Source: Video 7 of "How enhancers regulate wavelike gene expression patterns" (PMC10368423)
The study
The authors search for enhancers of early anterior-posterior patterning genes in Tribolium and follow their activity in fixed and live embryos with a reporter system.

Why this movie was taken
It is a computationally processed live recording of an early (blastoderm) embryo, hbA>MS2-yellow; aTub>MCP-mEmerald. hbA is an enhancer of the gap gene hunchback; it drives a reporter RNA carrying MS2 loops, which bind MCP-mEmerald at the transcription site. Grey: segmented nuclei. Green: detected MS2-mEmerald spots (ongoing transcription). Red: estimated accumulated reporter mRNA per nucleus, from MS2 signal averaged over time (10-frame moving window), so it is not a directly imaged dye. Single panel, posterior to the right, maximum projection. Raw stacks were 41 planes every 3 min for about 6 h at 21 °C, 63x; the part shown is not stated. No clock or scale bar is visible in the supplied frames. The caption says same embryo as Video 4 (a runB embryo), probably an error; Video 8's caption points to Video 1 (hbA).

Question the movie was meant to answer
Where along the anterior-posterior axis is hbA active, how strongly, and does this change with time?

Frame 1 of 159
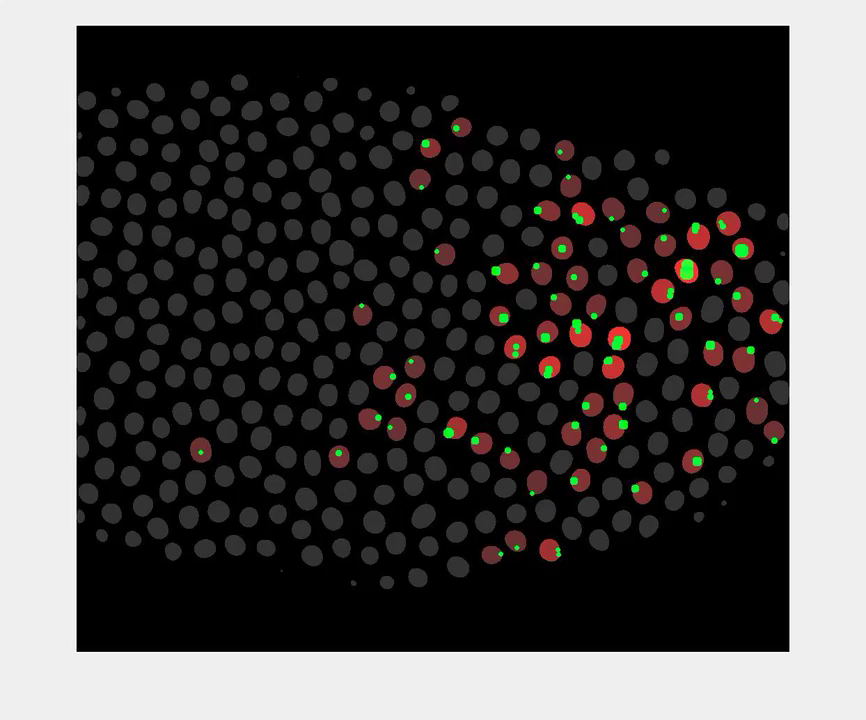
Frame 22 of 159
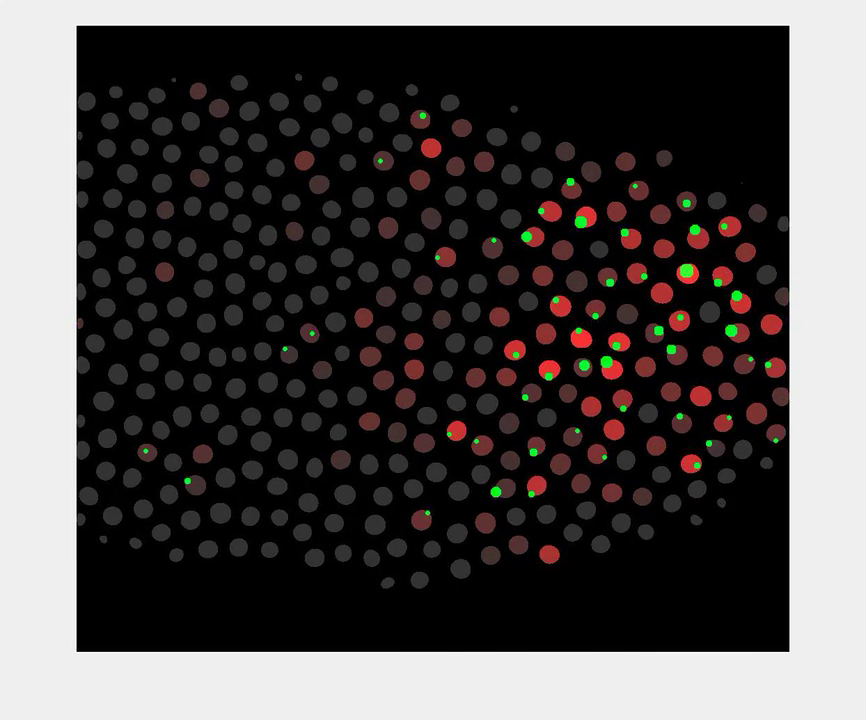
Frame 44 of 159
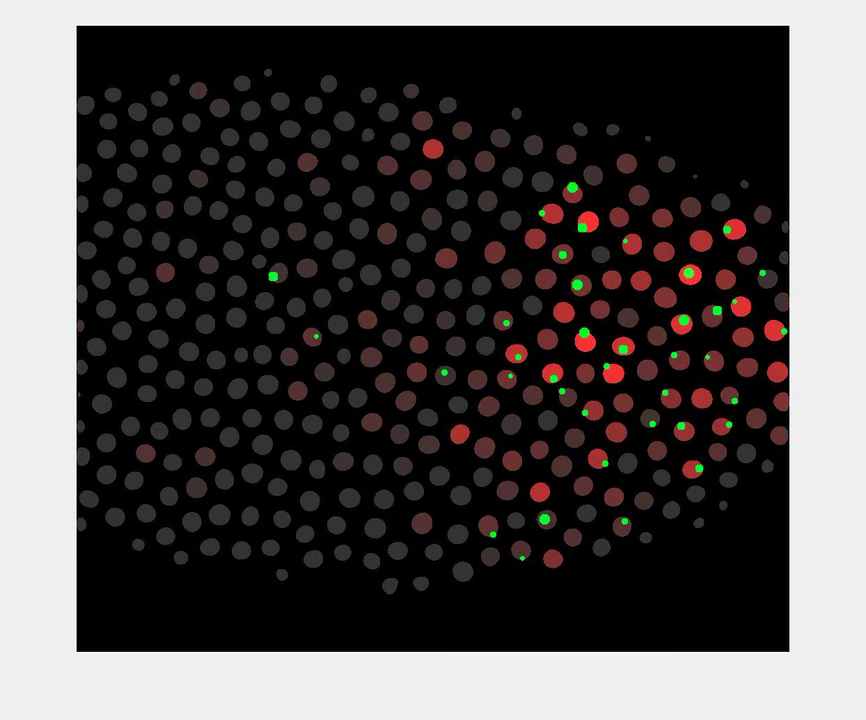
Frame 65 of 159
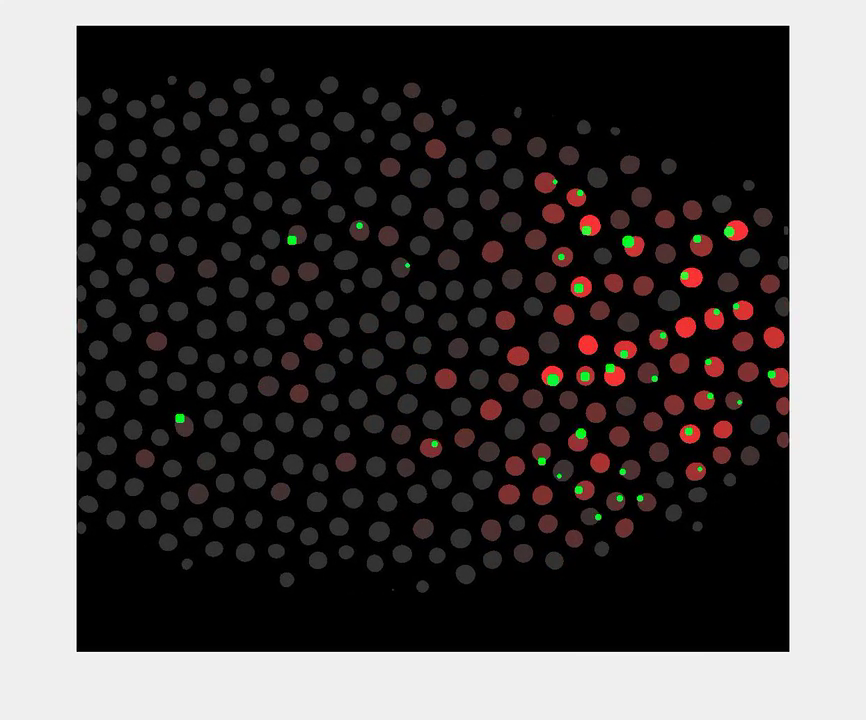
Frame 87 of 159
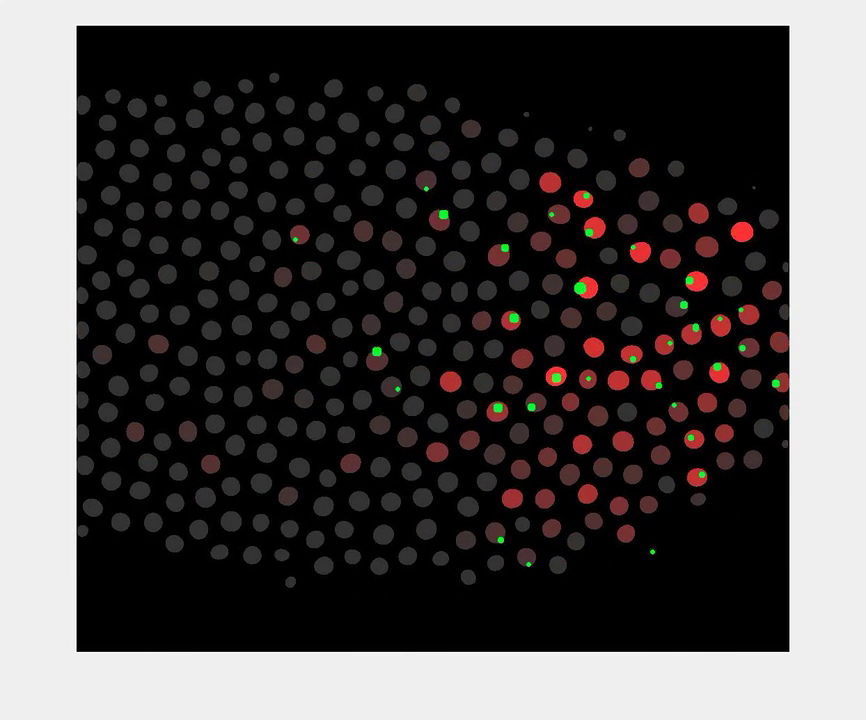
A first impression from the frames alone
One locus transcribes almost continuously while its neighbours burst and then shut down. In the contact sheets this nucleus carries an MCP-mEmerald spot at nearly every time point (apparent misses near frames 53 and 124). Its spot is again large near frame 146, when most nearby posterior nuclei are silent. If bursting at a rate set only by axial position were the whole story, a run this long beside mostly silent neighbours should be rare. The locus may sit in a slowly switching active promoter state, escape the posterior repression, or carry an unusual reporter dose. The first two would be a form of transcriptional memory that a simple two-state promoter does not predict. The notes record the nucleus, but do not test its run against a bursting model or explain its survival into the clearance phase.

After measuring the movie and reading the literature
One bright reporter locus; many neighbours dim, some silent
In one beetle embryo a single nucleus shows its reporter gene as on in 36 of 37 images, but the raw movie shows that most of its seemingly silent neighbours carry a dim spot at the same gene for much of the late phase and only some go dark, so it looks like the bright end of a graded spread rather than a separate always-on class.

A transcribing reporter gene appears as one bright dot in its nucleus. The reader saw one posterior nucleus keep its dot while neighbours went dark. The first half holds: of 279 tracked nuclei, this one has a called dot in 36 of 37 distinct images, the next in 31. In the raw recording of the same embryo the dot is present in all 37 images and is the brightest on average.

The second half is partly a threshold effect. Dots are called above about 70 grey levels at all times. Within gaps of one to eight uncalled images, 98-99% of 812 gene positions still carry a signal above control. Among the 12 nearest nuclei in the last nine images, 17 of 108 nucleus-images are called, 67 are dim and 24 are at control level. Some nuclei truly go dark: 2 of 12 for most of that time, about 4 of 12 at the very end. Among 51 posterior nuclei, 14 end at control level. A dim dot may include RNA still held at the gene, so activity is inferred.

Is the run too long for chance? Memoryless bursting set by position and time reaches 36 calls in at most 1 of 3000 simulated embryos. But that model also fails for other nuclei: without this one, brighter-than-expected nuclei tend to stay brighter between thirds of the movie (rho 0.30-0.52), still 0.26-0.48 after spot-free nuclear area, glow and position are controlled. With that persistence, 4-8% of simulated embryos contain such a nucleus, and after covariates another nucleus has an equal excess.

Several results speak against a strong claim. Using the movie's own nuclear area as a control weakens persistence to 0.13-0.28, and a simpler local measure finds no significant link between first and last thirds. The one independent embryo, with another enhancer, has one outlier but no persistence.

Extra reporter dose is unlikely: the cross gives one copy, a second dot appears only in image 1, and nuclear size and glow lie within its neighbours' range. Escape from repression is not excluded, since its dot holds relative to nuclear glow while neighbours fall, but nothing here measured a repressor. Promoter memory is likewise untested.

The paper states the empirical threshold but the passages and figures I saw do not analyse single nuclei. Graded transcription is known in Dictyostelium. What is left is a modest new case in one embryo, and a caution against reading processed dots as on or off.

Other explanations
(1) Memoryless two-state bursting at rates set by position and time: about 0.03. >=36 calls in 1 of 3000 simulated embryos (0 of 3000 without this nucleus in the fit); the short-memory continuous model 0.1-0.3%. Against dismissing it: the binary test uses thresholded calls, and the fitted space-time surface may be wrong.
(2) A distinct locked-on state in this nucleus: 0.1. For: excess steady over thirds (48, 42, 48). Against: graded means (110, 96, 89, 86, 85) and at threshold 40-50 a second nucleus is also on in 37 of 37.
(3) Escape from posterior repression: 0.1. For: spot relative to nuclear glow holds (2.65 to 3.04) while neighbours fall (1.83 to 1.45), and 4 of 12 neighbours end dark. Against: raw spot falls 23%; at least three neighbours (121, 89, 103) also end bright in raw data. Repressor untested.
(4) Unusual dose: 0.04. Cross gives one reporter copy; a second dot in image 1 only, as in 28% of active nuclei. Its spot-free area (451) lies inside the neighbours' range (423-491), as does its total glow. An earlier 99th-percentile area used the movie's own segmentation, which may include the spot. Copy number itself was not measured.
(5) Depth, segmentation or optical bias: 0.05 as the sole cause. Its glow is at the 74th percentile and total glow at the 93rd.
(6) Aggregate, overlap or tracking swap: 0.03. One fluctuating spot moves smoothly within one nucleus; z-stacks are unavailable.

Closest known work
Nearest opened paper: PMC4850746 (passages read), Dictyostelium actin: a continuum of initiation rates fits better than on/off; rates fluctuate over about 5-6 min, sometimes constant up to 15 min. Same: graded activity. New here: beetle blastoderm, one developmental enhancer, and nucleus differences detectable over tens of minutes, in one embryo. PMC13120686 (passages read): variation between Drosophila nuclei from mitotic exit and bursting, with memory effects that fade. Same: one-allele variation between nuclei. Differs: species, and the long interphase examined here. PMC7864633 (passages read): Drosophila eve nuclei switch between bursting and quiescent states at moving stripe edges. Same: single nuclei in a moving domain. Differs: here many uncalled loci are dim rather than dark. Seen in search only, not opened: PMC8897465, PMC5152799. The Tribolium search returned only the source paper for beetle MS2.

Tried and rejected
First segmentation clipped the top of the panel; redone (then 12). A strict threshold set from uncalled nuclei gave 24 of 37; it is inflated by dim loci, so fixed thresholds were used: 37 at 60, 36 at 70, 34 at 80, 33 at 90, 25 at 100. No sharing between nearest nuclei (correlation -0.13). The movie's segmented area suggested an unusually large nucleus (99th percentile); the spot-free area puts it at the 91st, within its neighbours' range. Two runB runs did not finish; a check did, with a different background filter, so its thresholds are not strictly comparable. There, 76% of 147 short-gap loci were above control, weaker than the 98-99% in hbA.

